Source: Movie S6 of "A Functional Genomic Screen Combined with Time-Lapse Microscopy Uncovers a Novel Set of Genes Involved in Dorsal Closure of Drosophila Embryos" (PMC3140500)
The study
In dorsal closure, two epithelial sheets of the Drosophila embryo move towards the dorsal midline to cover a gap occupied by another tissue, the amnioserosa. The authors combine RNA interference with live imaging to look for genes that act in this process, and choose pebble (pbl), which encodes an activator (GEF) of Rho-family GTPases, for detailed study.

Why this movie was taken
It is part of testing the role of pbl in the epithelium. Living embryos express arm:GFP (shown in white), which outlines the cells. Left panel: wild-type control. Right panel: embryo homozygous for pbl3, a strong hypomorphic (reduced-function) allele. Dorsal view, confocal microscope. The printed clock runs from 0 to 70 min over 71 frames, so about 1 min per frame. Scale bars 10 µm. No tissues are labelled in the frames.

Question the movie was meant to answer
How do the size, shape and arrangement of the epithelial cells compare between wild-type and pbl mutant embryos over the course of dorsal closure?

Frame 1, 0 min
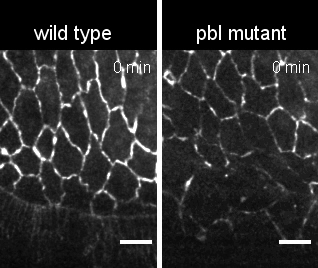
In dorsal closure, the amnioserosa cells contract apically and pull on the two flanking epidermal sheets, while an actomyosin cable tightens along each sheet's leading edge; filopodia later zip the sheets together at the midline. Arm:GFP is β-catenin at the adherens junctions, so it traces the contacts that carry these forces. Pebble, the fly Ect2, activates Rho1 to build the cytokinetic ring, and may also act through Rho-family GTPases outside division. The movie therefore asks what epidermis the mutant embryo has to close with, and how that epidermis behaves.

The tissues are unlabelled, but I read the large, strongly outlined cells as amnioserosa and the tissue beyond their margin as epidermis. In wild type, a smooth, gently curved boundary separates them, and faint, closely spaced striations beyond it suggest narrow epidermal cells already elongated toward the midline. In the mutant, the amnioserosa cells are of roughly similar size, but the presumed epidermal cells are sparse, broad and irregular, some over 10 µm across, with no clear straight front. That fits known biology: epidermal cells divide after cellularization and would fail cytokinesis, whereas amnioserosa cells do not divide then. The mutant's weaker junction signal could simply reflect focus or expression. Neither embryo has closed here, and movement cannot yet be judged.

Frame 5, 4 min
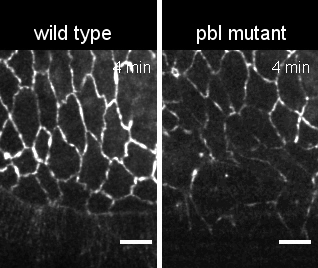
The wild-type amnioserosa cells are reshaping individually while keeping most of their neighbours, which fits the pulsed actomyosin contraction known from other work on this tissue. One cell near the epidermis narrows by 4 min as one of its side junctions turns from smooth to wavy, probably slack left by a shrinking apex. A stepped junction farther dorsally rounds into an arc. Myosin is not labelled, so the cause is inferred. The epidermal front barely moves, as expected for a slow ratchet over a few minutes.

The mutant amnioserosa cells also bend and reshape, so reduced pbl has not frozen this tissue. Several junctions in both mutant tissues shift about 2 µm in the dorsal direction; because they shift together, embryo drift is as likely as closure. One presumed epidermal outline now reads as more than 20 µm wide, larger than I suggested earlier, which strengthens the case for failed cytokinesis. Gaps in its neighbours' faint contacts may be focus rather than junction loss.

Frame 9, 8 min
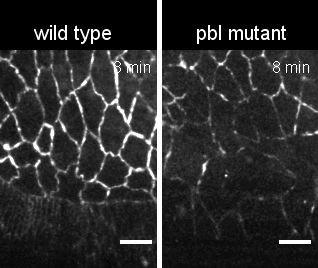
The wild-type amnioserosa is now shortening, and the epidermis is closing with it. The front advances about 3 µm and amnioserosa junctions near it move 2–3 µm dorsally, while junctions 25–35 µm farther dorsally move about 1 µm or less; whole-embryo drift would have moved both equally. Individual junctions slacken and tighten within minutes: one is wavy, straightens, then buckles again, as expected if neighbours contract in turn. The arched contacts I described earlier pull into one straighter line, probably under tension. The epidermal striations sharpen and lie roughly 2 µm apart, which fits the borders of narrow, elongated leading cells.

Mutant amnioserosa junctions also move dorsally, by about 2–4 µm, but the far dorsal ones move as much as those near the epidermis, so this does not yet separate closure from drift. The very broad presumed epidermal cell persists undivided. Below it, patchy contacts resolve into a peaked outline, favouring focus over missing junctions.

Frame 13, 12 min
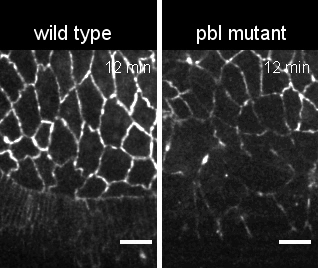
The wild-type closure front gains a further 1–1.5 µm, but this interval supports my active-shortening reading less well, because most dorsal amnioserosa junctions shift by a similar 1.5–2 µm and drift could contribute. Local mechanics still show: one junction goes from straight at 8 min to a persistent kink by 10 min, while a wavy junction just dorsal to it pulls straight. Neighbouring cells are probably trading tension as their apices contract and relax out of step.

The mutant amnioserosa clearly reshapes too. One cell next to the transverse contact line narrows from about 8 to 6 µm as its neighbour widens, so apical contractility probably survives reduced pbl. Amnioserosa junctions slide 2–3 µm along the embryo's length while deeper epidermal contacts barely follow, which drift alone would not produce. That transverse line now looks more continuous and may be the front I failed to find. The very broad presumed epidermal cell remains undivided; its patchier outline could be focus.

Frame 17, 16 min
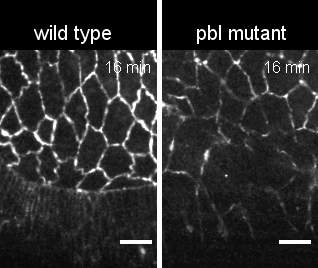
The wild-type amnioserosa is shortening again, and this interval restores the reading I doubted last time. The front advances about 2–2.5 µm, while junctions a few cells dorsal to it move less, mostly between 0 and 0.9 µm the same way, so drift explains little of the approach. Tension probably keeps shifting locally: a V-shaped contact between two amnioserosa cells stays kinked until 15 min, then pulls nearly straight by 16, whereas a straight contact near the front turns wavy by 13 min and stays so.

In the mutant, the presumed amnioserosa cell beside the transverse line widens from about 6 to 8–9 µm, mostly within the first minute. After its earlier narrowing, this suggests reversible pulses without a clear ratchet. That line does not advance, and its middle is now patchy, weakening my suggestion that it is a continuous front. Nearby, a contact sharpens to outline another large epidermal cell, roughly 9 by 17 µm, again consistent with failed cytokinesis.

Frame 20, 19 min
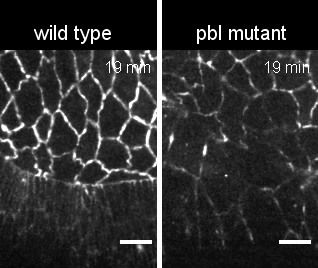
The wild-type amnioserosa keeps shortening as the epidermis closes. The front advances about 2–2.5 µm along its length, while junctions a few cells dorsal to it move about 1–1.5 µm the same way, so drift could explain much of the advance but not all. Cells next to the front shrink unevenly: one narrows from about 8 to 6 µm, mainly after 18 min, as its neighbour widens. Another tapers where it meets the epidermis and its junctions crumple, probably because its apex loses area faster than its junctions are removed. Epidermal striations now end sharply at the front.

In the mutant, one presumed amnioserosa contact bows sideways, widening one cell while its neighbour narrows from about 7 to 4–5 µm, with reversals on the way. Amnioserosa junctions creep nearly 1 µm dorsally, but most presumed epidermal contacts stay in place or slip slightly ventrally, so nothing here supports closure. A three-way junction sharpens between broad epidermal cells, so they still meet as large polygons, and none divides.

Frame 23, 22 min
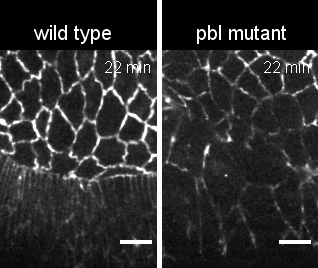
The wild-type amnioserosa shortens a little more, bringing the epidermis with it. The front advances about 2 µm, while most junctions several cells dorsal to it move only 0.5–1.5 µm the same way, so drift is again only part of the advance. Contraction still looks local: farther dorsally, one straight junction turns wavy by 20 min and stays so, while a large neighbouring cell rounds slightly. The crumpled junctions at the front partly straighten, suggesting that tension returned or slack membrane was removed. Epidermal striations sharpen, probably partly through focus, and still run perpendicular to the front.

In the mutant, amnioserosa junctions slide 2–3 µm along the embryo and about 1 µm ventrally, whereas deeper epidermal contacts shift only about 1 µm in mixed directions. This differential movement implies deformation between the tissues, not organised closure. The transverse line breaks up further, so it is unlikely to be a continuous front. A three-way epidermal junction resolves into two close contacts by 21 min, through remodelling or focus; the broad cells remain undivided.

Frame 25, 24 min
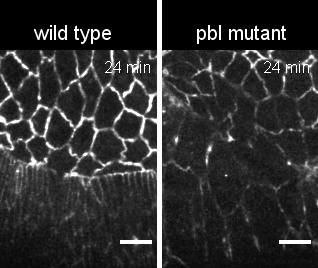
The wild-type amnioserosa mostly redistributes area this time, with little net closure. The front advances about 1.4 µm near one end but only about 0.8 µm elsewhere. Along its flatter stretch, the thin edge-row cells keep nearly the same height, while the contact above the next row moves 2 µm or more dorsally. A second-row cell there lengthens by about 1.5 µm as the large cell just dorsal to it shortens from about 15 to 13.5 µm. This fits neighbours contracting and being stretched in turn. Near the advancing end, one cell rounds and widens as its neighbour narrows from about 7 to 5 µm. Farther dorsally, a straight contact becomes thick and bent by 24 min, probably slack junction bunching up. The flatter front now reads as a continuous line, consistent with a taut leading edge.

The mutant amnioserosa also deforms: one vertex slides about 2.5 µm along the embryo while nearby vertices move less. A three-way epidermal junction shifts about 1 µm ventrally, away from closure. Long epidermal contacts now outline another broad cell, about 11 µm wide; none divides.

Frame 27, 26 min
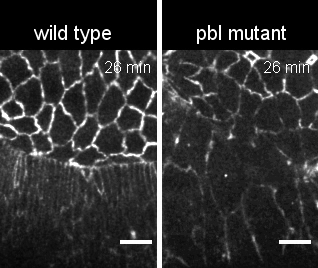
The wild-type amnioserosa shortens and the epidermis closes with it. The front advances about 3 µm along its whole length, while contacts several cells dorsal to it move about 1 µm or less toward the midline, so drift explains little of this step. Most of the advance, over 2 µm, falls in the single step from 24–25 min's position; a change of focus or missed time could exaggerate that speed. Amnioserosa cells take up the loss unevenly: one touching the epidermis flattens from about 8 to 5 µm, and another near the opposite end of that row shrinks similarly in the last minute. The front's earlier gap is now bridged, through focus or a straightening, tauter edge.

In the mutant, a small dorsal amnioserosa cell shrinks to a brightly outlined square about 4 µm across, and a contact nearby crumples. This supports surviving apical contraction; the small cell might be leaving the sheet, but that is not shown. A broad epidermal cell resolves as an arch about 11 µm wide and over 20 µm long dorsoventrally, so "irregular" was too simple: at least some oversized cells elongate. Its dorsal end hardly advances.

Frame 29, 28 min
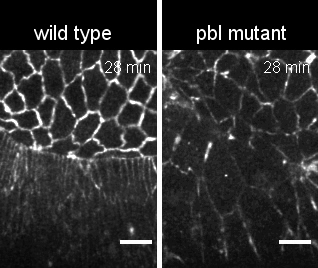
The wild-type epidermis advances again, by about 2 µm, but the amnioserosa shortens unevenly. Toward one end, junctions several cells dorsal travel as far as the front, which tissue shift could explain. Toward the other, a large cell loses about 1 µm in length because its dorsal vertex moves only 0.7 µm, so shortening is clearer there. A small cell two rows from the epidermis reopens from about 6 to 7–7.5 µm, mostly in the first minute, and its crumpled side straightens; a larger cell just dorsal then indents, its contacts wavy by 28 min. This is probably another exchange of tension between neighbours.

In the mutant, the bright square amnioserosa cell collapses to a solid spot and a second small outline closes, which favours extreme apical constriction or extrusion, though focus or the nearby field edge could contribute. Crumpled contacts next to them straighten. A new faint contact outlines another elongated epidermal cell, roughly 12 by 19 µm, while the arched cell's dorsal end fades. The contacts ventral to them hardly move dorsally, so closure remains unsupported.

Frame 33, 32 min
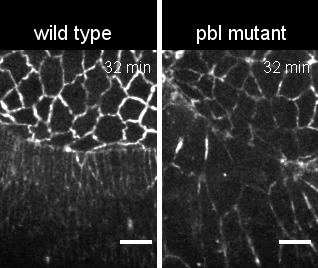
The wild-type amnioserosa shortens again and the epidermis follows. The front gains about 2–2.5 µm. Junctions several cells dorsal move only about 0.5 µm toward one end but up to 1.6 µm toward the other, so shortening is clearest at the first. One large cell near the front has a puckered dorsal border at 30 min, which pulls taut as the cell rounds by 32; its dorsal neighbour's side contacts become wavier, suggesting another exchange of tension. Cells touching the epidermis stay squeezed into spindles or a sliver about 2 µm tall. A V-shaped contact sharpens just inside the epidermis, perhaps a trapped amnioserosa tip or a wedged epidermal cell.

In the mutant, the collapsed dorsal amnioserosa cell shows a small lumen again at 29 min, so its closure is neither smooth nor certain. A Y-shaped junction resolves by 30 min, and long contacts 5–6 µm apart run toward a bright junctional cluster. These epidermal cells therefore elongate but stay far wider than the wild-type striations. An oblique, broken border leading toward that cluster is now a better candidate for the front than my earlier transverse line. It shows no coordinated advance.

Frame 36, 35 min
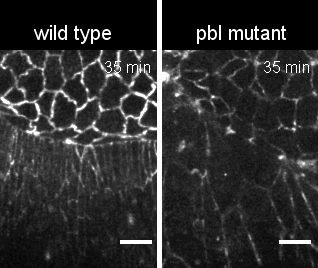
The wild-type epidermis keeps closing, but much of this step is shared travel. The front gains about 2–2.5 µm, while vertices two or three rows dorsal move about 1–1.8 µm the same way; only those farther in, beyond about 24 µm, stay below 1 µm. A large cell next to the front flattens from about 9 to 8 µm. Farther dorsally, one cell narrows from about 7 to 5.5 µm while a straight contact a cell away buckles into a hook by 34 min, so contraction remains local. The V-shaped contact moves with the front and a second contact beside it joins the edge, favouring a wedged epidermal cell over a trapped amnioserosa tip. Short cross-contacts appear about 15 µm behind the front, perhaps the ventral ends of leading cells. The clearest striations lie 1.5–2 µm apart, again as expected for cell borders.

In the mutant, broad epidermal contacts fan out from the junctional cluster, suggesting cells bunched at one point along the front. The cluster moves only about 1 µm dorsally and the arched cell's end does not advance. Two amnioserosa contacts condense into knots, probably by constriction.

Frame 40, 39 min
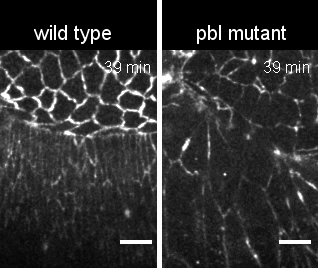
The wild-type amnioserosa shortens between a nearly stationary dorsal interior and the advancing epidermis. The front gains 2–3 µm while vertices two or three rows dorsal hardly move, so drift explains little. One large cell near the edge shortens from about 11 to 9 µm. A rounded neighbour flattens from about 7 to 6 µm, mostly in the last minute, as the cell ventral to it opens slightly, probably yielding to its pull. The V-shaped contact at the front shrinks from about 4.5 to 2 µm deep, reopening the question of a retracting amnioserosa tip versus a shrinking epidermal wedge. More cross-contacts appear about 15 µm behind the front, supporting a regular row of long, narrow leading cells.

In the mutant, the junctional cluster moves about 1.5 µm toward largely stationary amnioserosa vertices, a first hint of local approach. Deeper epidermal contacts do not follow. A second fan sharpens farther along the oblique border, where one cell is about 7 µm wide, so bunching at the presumed front is not confined to one point.

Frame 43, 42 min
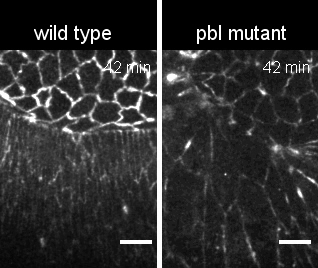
The wild-type amnioserosa mostly redistributes area here, with less net shortening than in the last interval. The front moves dorsally about 1–1.5 µm, but vertices several rows dorsal move nearly as far, so drift could explain much of the advance. Local contraction is clearer: the small cell two rows from the epidermis narrows from about 5 to 3–4 µm, its borders thick and bent, while its neighbour rounds out, probably yielding to that pull. Nearer the flatter front, a straight side contact crumples into a zigzag by 41–42 min, and the cells touching the epidermis flatten into a longer sliver. The front's V-shaped contact persists without shrinking further, so its earlier retraction may not have been real.

In the mutant, the junctional cluster moves about 1–1.5 µm dorsally, but a nearby amnioserosa vertex moves similarly, weakening my hint of local approach. Deeper epidermal contacts shift 1 µm or less. Amnioserosa cells beside the border now resolve as rounded outlines of roughly normal size, partly through focus, while the epidermal cells stay broad and undivided.

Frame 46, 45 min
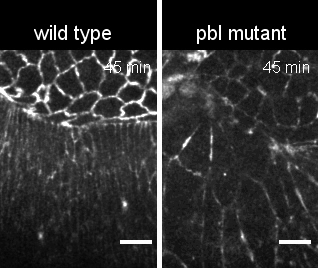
The wild-type amnioserosa resumes shortening, and the epidermis closes with it. The front gains about 1.5–2 µm, while vertices several rows dorsal move about 1 µm the same way, so drift accounts for part of this. Contraction is clearest beside the front. At one end a cell collapses by 44–45 min, its border folding into a hook as its dorsal neighbour rounds out, and the small cell two rows in narrows to about 2 µm. The folding again suggests that apices shrink faster than junctions are removed. The V-shaped contact now joins a long contact running ventrally from its tip, so it sits between two epidermal neighbours, though a trapped amnioserosa tip could do the same.

In the mutant, two contacts brighten and converge dorsally, and a ventral border sharpens, perhaps by focus. They outline an undivided epidermal cell tapering from about 10 to 3 µm, so broad cells can narrow toward the presumed front. The junctional cluster hardly advances.

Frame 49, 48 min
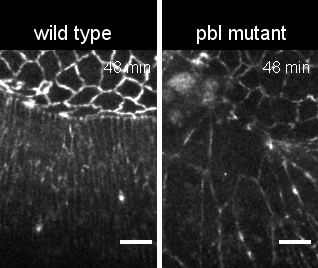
The wild-type amnioserosa shortens against a slower-moving interior, and the epidermis closes with it. The front gains about 2–2.5 µm, while vertices about three rows dorsal move roughly 1 µm, so shared travel explains part of this. Large cells two rows in lose 1–1.5 µm of length, so shortening extends beyond the edge row. The small pinched cell shortens into a thick-walled ring; its junctions are probably condensing as its apex shrinks, though it has not disappeared. The V-shaped contact loses one arm but its tip keeps pace with the front, which does not support a retracting amnioserosa tip.

In the mutant, the junctional cluster condenses and moves about 1 µm dorsally, while most nearby amnioserosa vertices hardly move, so the epidermis gains slightly on its neighbour. Deeper epidermal points move nearly 1 µm too, so this small step is not just stretching at the edge. A contact now runs dorsally from the arched cell, so its arch probably abuts other epidermal cells, not the front. Between this contact and the nearest long one lies an undivided region about 15 µm wide, though the fading contacts nearby suggest focus changed.

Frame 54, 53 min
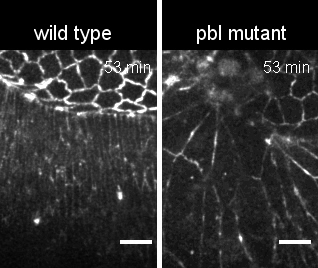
The wild-type amnioserosa keeps losing surface at its margin as the epidermis closes. The front gains about 2 µm at the end near the pinched cell but only about 1 µm along the flatter stretch, where dorsal vertices shift about 0.5 µm. The pinched cell's ring loses its lumen and becomes a dense junctional streak, so its apex has nearly or fully closed; delamination is plausible but not shown. Edge-row cells thin to slivers, and a cell just dorsal flattens from about 6 to 5 µm.

In the mutant, epidermal contacts converge on a second point beneath blurred rounded bodies, 5–7 µm across. These are probably yolk below the amnioserosa, because similar bodies lie under it in both genotypes in another movie of this study. A wavy ventral border, visible from 49 min, completes a cell tapering from about 9 to 2 µm, so bunching probably narrows the dorsal ends of oversized cells. A faint contact now crosses the 15 µm region I called undivided; it probably came into focus. The arched cell's dorsal contact reaches the first cluster, which advances about 1.2 µm while nearby amnioserosa and deep epidermal contacts hardly move: a small local gain.

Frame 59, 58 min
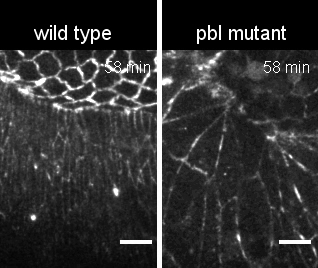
The wild-type amnioserosa shortens only slightly near the flatter front. The front moves about 1 µm dorsally, but bright points deep in the epidermis move similarly, so the sheet travels as a unit. Farther inside, a large amnioserosa cell contracts from about 7 by 10 to 5.5 by 7.5 µm; its dorsal border moves ventrally, which drift toward the midline cannot explain. Edge-row cells flatten further. Epidermal contacts form a comb at the front, 1.5–2 µm apart, supporting narrow leading cells.

In the mutant, the second fan's dorsal apex shifts about 3 µm along the embryo with little dorsal movement, while the first cluster creeps about 1 µm dorsally, no more than deeper contacts. The oversized cells of the second fan are therefore sheared sideways, probably by tension at the convergence point, without advancing together. A bright border sharpens beside this apex by 57–58 min, and another undivided cell resolves, about 10 µm wide and over 25 µm long. Nearby amnioserosa outlines fade, through focus or sinking. A blurred body slides about 8 µm, farther than the contacts, so it lies at another depth, probably yolk moving beneath the sheet.

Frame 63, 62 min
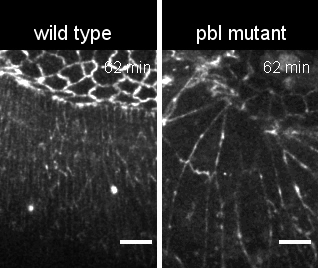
The wild-type amnioserosa shortens against its interior again, and the epidermis closes with it. The front gains about 2.5 µm near one end, while a bright amnioserosa vertex just dorsal to it moves only about 0.6 µm; along the flatter stretch the gain is about 1.2 µm. Two bright points deep in the epidermis also move dorsally, by about 3 and 0.7 µm, suggesting the sheet is travelling unevenly, faster at the advancing end. A small amnioserosa cell three rows in shrinks from about 6 by 7 to 4 by 5 µm, narrowing mainly within the first minute without reopening, which fits a ratcheted contraction.

In the mutant, the front advances unevenly. The first cluster gains about 2 µm dorsally, against about 1 µm for nearby amnioserosa and deeper epidermal contacts, so the border closes slightly there and its broad cells are probably stretched. The second fan's apex moves about 1–1.5 µm, but an amnioserosa vertex beyond it moves similarly, so that gap does not close. A cross-contact between two of its cells buckles by 61 min, implying locally lost tension. Polygonal amnioserosa outlines reappear, so their earlier fading was probably focus.

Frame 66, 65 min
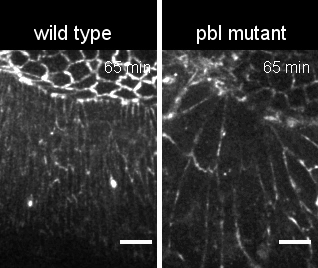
The wild-type amnioserosa mostly travels with the epidermis this time, with little net shortening. The front gains about 1.2 µm, but amnioserosa vertices two or three rows dorsal move 1.2–1.5 µm too, and two bright points deep in the epidermis move 1.4–2 µm, so tissue shift could explain the advance. Contraction persists locally: the small cell three rows in tapers progressively into a triangle about 4 µm across, supporting a ratchet. The front's comb of contacts sharpens, again indicating narrow leading cells.

In the mutant, the second fan's apex moves about 2 µm dorsally, but the adjacent amnioserosa vertex matches it. At the first cluster, now drawn out into a bright border, the epidermis moves about 3.5–4 µm, against about 1.5 µm for nearby amnioserosa contacts, which suggests limited local closure. More than half comes in the step to 63 min, when the whole mutant field changes abruptly, so focus or missed time may exaggerate the speed but not the gain over its neighbours. Deep points move about 1 µm, so broad cells are probably stretching. The cross-contact smooths into an arc, consistent with tension returning. A Y-junction sharpens between still-broad cells; none divides.

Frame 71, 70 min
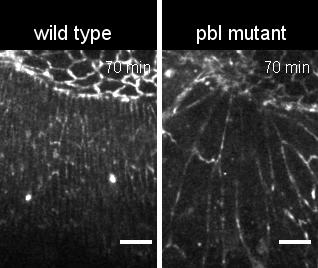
The wild-type amnioserosa keeps losing surface, and the epidermis follows. The front gains about 2.5 µm toward the pinched end against 1 µm for a nearby amnioserosa vertex, and about 1–1.5 µm along much of the flatter stretch. Deep epidermal points move 1.4–1.8 µm, so some of this is shared travel. The triangular cell closes to little more than a junction by 70 min; its apex is lost or nearly so, as in the ratchet I proposed, but delamination is not shown. Edge-row slivers thin further.

In the mutant, the border that advanced last time gains another 4–5 µm, steadily after 66 min, against about 2–2.5 µm for neighbouring amnioserosa contacts, which crowd together. This strengthens the case for local closure, which I earlier called unsupported. Epidermal contacts deeper than the border now follow, mostly by 2–2.5 µm, so the oversized cells both travel dorsally and stretch as they are pulled. They still converge in fans and none divides. Neither embryo closes in view: the wild type advances as a narrow-celled sheet, the mutant unevenly with far fewer, broader cells.

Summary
Dorsal closure links two tissues: amnioserosa cells shrink their apices and pull on the epidermis, which elongates and resists, while an actomyosin cable and zipping assist (PMC9148979). In wild type, amnioserosa cells reshape out of step throughout, their junctions buckling and tightening. They fall from roughly 10 µm across or more at 0 min to flattened cells at the margin by 48 min, and some apices there close almost completely (45–53 and 65–70 min). The epidermal front moves about 36 µm in 70 min as a straight comb of narrow cells, with the epidermis behind it travelling too. In the mutant, amnioserosa cells also contract and become smaller. Broad, irregular epidermal cells at 0 min become long cells fanned toward convergence points by 32–70 min. Comparing distant frames corrects my caution: at the first junctional cluster the mutant border moves about 18 µm between 32 and 70 min, similar to wild type (about 17 µm), but more than half of it after 58 min. Nearby amnioserosa and deep epidermal contacts move only about 7 µm, so this is local closure, not drift. Abrupt single steps at 25–26 min (wild type) and 62–63 min (mutant) make short-term speeds uncertain. Neither gap closes in view.

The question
The movie answers it clearly for cell size and arrangement, and partly for shape and behaviour. Wild-type epidermal cells are narrow (contacts about 1.5–2 µm apart), aligned toward the midline and evenly packed behind a straight edge (19, 32, 48 and 70 min). Mutant cells are far fewer and mostly about 5–12 µm wide, and never divide in view. They begin irregular (0 min), then elongate, taper and bunch into fans behind an uneven front (32, 48 and 70 min). This fits failed cytokinesis, but nuclei are unlabelled, so multinucleation is not shown. One embryo per genotype, faint mutant contacts and changing focus limit comparison of rates and outcome; in another movie of this study a pbl mutant's opening does shrink shut, with an irregular edge.

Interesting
First, oversized cells converge on points along the mutant front (32–70 min). The bunching is clear; its cause is not. Patches of the edge may contract more strongly, or too few cells may share the cable's load. Imaging myosin with a segment marker, then cutting the edge by laser at and between fans, would distinguish these.

Second, part of the mutant border advances at a near-normal average rate while its broad cells stretch. Closure force may therefore depend little on epidermal cell number, perhaps because the amnioserosa supplies it. I am fairly sure of the advance, less of the cause. Restoring pbl in either tissue separately, and tracking more embryos, would test it.

Third, small amnioserosa outlines collapse into bright spots or streaks in both embryos (mutant 26–28 min; wild type 45–53 and 65–70 min). Apical closure is fairly convincing in wild type; in the mutant a lumen reappears at 29 min, so it is less secure, and delamination or death is a guess in both. Z-stacks with membrane and caspase reporters would show whether these cells leave the sheet.

